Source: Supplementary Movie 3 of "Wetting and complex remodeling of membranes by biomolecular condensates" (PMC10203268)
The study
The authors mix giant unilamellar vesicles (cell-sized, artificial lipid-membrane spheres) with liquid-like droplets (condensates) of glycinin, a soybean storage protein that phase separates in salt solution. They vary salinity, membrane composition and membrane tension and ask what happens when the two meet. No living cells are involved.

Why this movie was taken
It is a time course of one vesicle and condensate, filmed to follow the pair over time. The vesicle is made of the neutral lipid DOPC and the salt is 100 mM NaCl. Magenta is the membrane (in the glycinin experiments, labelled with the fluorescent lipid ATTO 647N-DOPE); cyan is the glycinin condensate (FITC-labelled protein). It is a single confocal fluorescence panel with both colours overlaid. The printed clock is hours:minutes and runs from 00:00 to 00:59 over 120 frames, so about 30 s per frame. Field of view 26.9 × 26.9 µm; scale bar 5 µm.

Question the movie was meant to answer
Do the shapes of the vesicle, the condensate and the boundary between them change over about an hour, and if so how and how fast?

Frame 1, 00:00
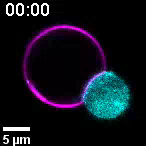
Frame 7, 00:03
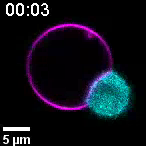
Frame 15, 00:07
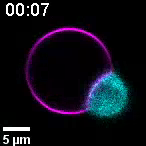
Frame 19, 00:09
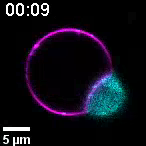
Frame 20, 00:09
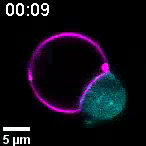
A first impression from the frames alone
Wetting relaxes over tens of minutes: both contact points advance and the dented interface flattens. Seen: the contact chord grows from about 7 to 10.8 µm by 00:38 and to about 11.7 µm at the end. Both contact points move outward around the vesicle by roughly similar angles, so the pair's axis hardly turns. The inward bow stays near 1 µm over a much longer chord, so the interface curves far less than at the start. Known: at equilibrium the contact angles reflect membrane-condensate affinity and tension. Inference: a wetting geometry measured early in this pair would differ strongly from one measured late. Viscosity-limited spreading is the simplest cause, but a slow drift in salt concentration or membrane tension would look similar.

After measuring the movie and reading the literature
Protein droplet slowly spreads over a membrane
In one filmed pair, a protein droplet stuck to an artificial membrane spreads fast for about ten minutes, then creeps outward until about 50 minutes, which the source paper largely already describes.

One glycinin droplet and one DOPC vesicle are followed for an hour. The first reader said that the droplet spreads slowly, both contact points moving apart and the dented boundary flattening. That holds for this pair (1 of 1). The chord across the contact grows from 6.7 to about 10.8 µm by 38 min and 11.7 µm at the end, while the pair's axis stays at 35-37.5°. One detail is off: the inward bow is near 1 µm only for the first 20 min, then falls to 0.5-0.6 µm.

The serious worry is focus. The vesicle's section radius swings between 6.8 and 7.8 µm, and four refocusing steps change the apparent contact. Frames with the same section radius still show growth from 6.7 to about 11.7 µm. A model with the droplet tilted about 24° out of the plane removes all four steps; with a larger assumed vesicle the tilts agree less well, but the corrected diameter still goes from 7.1 to 11.7 µm. The spreading is real. Angles read from raw frames are not trustworthy, as the paper's Supplementary Fig. 11 warns.

The corrected contact widens at 0.4 µm/min at first, 0.03-0.06 µm/min from 15 to 50 min, and is flat or slightly falling in the last minutes. Raw chord gives different late rates because of refocusing, so these depend on the correction. In Movie 1, at the same lipid and salt, most lengthening is over by 13 min, matching the paper's plotted curve. Movie 4 is too short to test.

The source paper reports the phenomenon: wetting takes minutes to hours, angles need 20-30 min, viscosity is the likely reason, ruffles stabilize in 40-60 min, and in this movie contact area increases with ruffling. Fig. 7a shows this pair at four times. Its data use final shapes, which already meets the reader's caution about early measurements.

What remains is small. From the paper's viscosity and tension I estimate a capillary time of about 40 s, so simple viscous flow does not obviously explain tens of minutes of creep. Roughness rises with contact size late on, but the creep begins before visible ruffling. Membrane supply, contact-line friction, near-equilibrium slowing and salt drift are untested. It is one pair, without 3D stacks, osmolarity records or unlit controls. Literature searches found related slow wetting or engulfment but no closer match than the source. Verdict: real, largely explained, low novelty.

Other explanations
1. Section height or rotation as main cause, about 7%. For: jumps of several degrees at 4 of 4 refocus steps. Against: matched sections grow from 6.7 to about 11.7 µm; bisector constant. Residual: a slow change in out-of-plane tilt cannot be excluded.
2. Slow release of membrane area, or ruffling, contributing to the late stage, about 50%. For: roughness rises from 0.055 to 0.12 µm between 25 and 60 min; detrended roughness and corrected diameter correlate (rho 0.41-0.44), though shared fit and focus errors could cause this; the paper links contact area to ruffling. Against: roughness stays 0.05-0.06 µm at 15-30 min while the contact is already creeping, so visible ruffling is not needed for the early creep. Cause untested.
3. Salt or osmolarity drift, about 15% as a contributor. Against: maximum section radius stable at 7.79, 7.72 and 7.75 µm (frames 19, 43, 108). Not measured; I found no statement that the glycinin chamber was sealed.
4. Light damage or bleaching, about 5%. The green signal falls, the vesicle stays whole; no unlit control.

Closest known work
PMC10203268 (opened; source, nearest): states the slow wetting and the growth of contact with ruffling for this very movie. Left as new: only a numerical, focus-corrected time course for one pair.
PMC10539446 (opened): glycinin at 100 mM NaCl is a viscoelastic liquid, kPa s, drops fuse within minutes; no wetting time course in the passages read.
PMC9354246 (opened): coacervates wet and enter liposomes within seconds, up to 20 min in one case; other materials, full engulfment.
PMC11187966 (opened): light-driven membrane area changes glycinin contact angle; driven, not spontaneous.
PMC6155009 (opened): water drops in oil pass from fast spreading to slow relaxation over about 1000 s on a rough solid; similar shape, no membrane.

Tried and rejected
Angles from raw sections: shift by several degrees with refocusing, so no contact angle or geometric factor is claimed. Condensate area by threshold: changes with focus and merges with neighbours. Tilt of zero or 10°: leaves jumps. 'Creep with no plateau to the end of the hour': withdrawn, the last 6-10 min are flat or slightly falling. 'Single exponential only moderately worse': withdrawn.

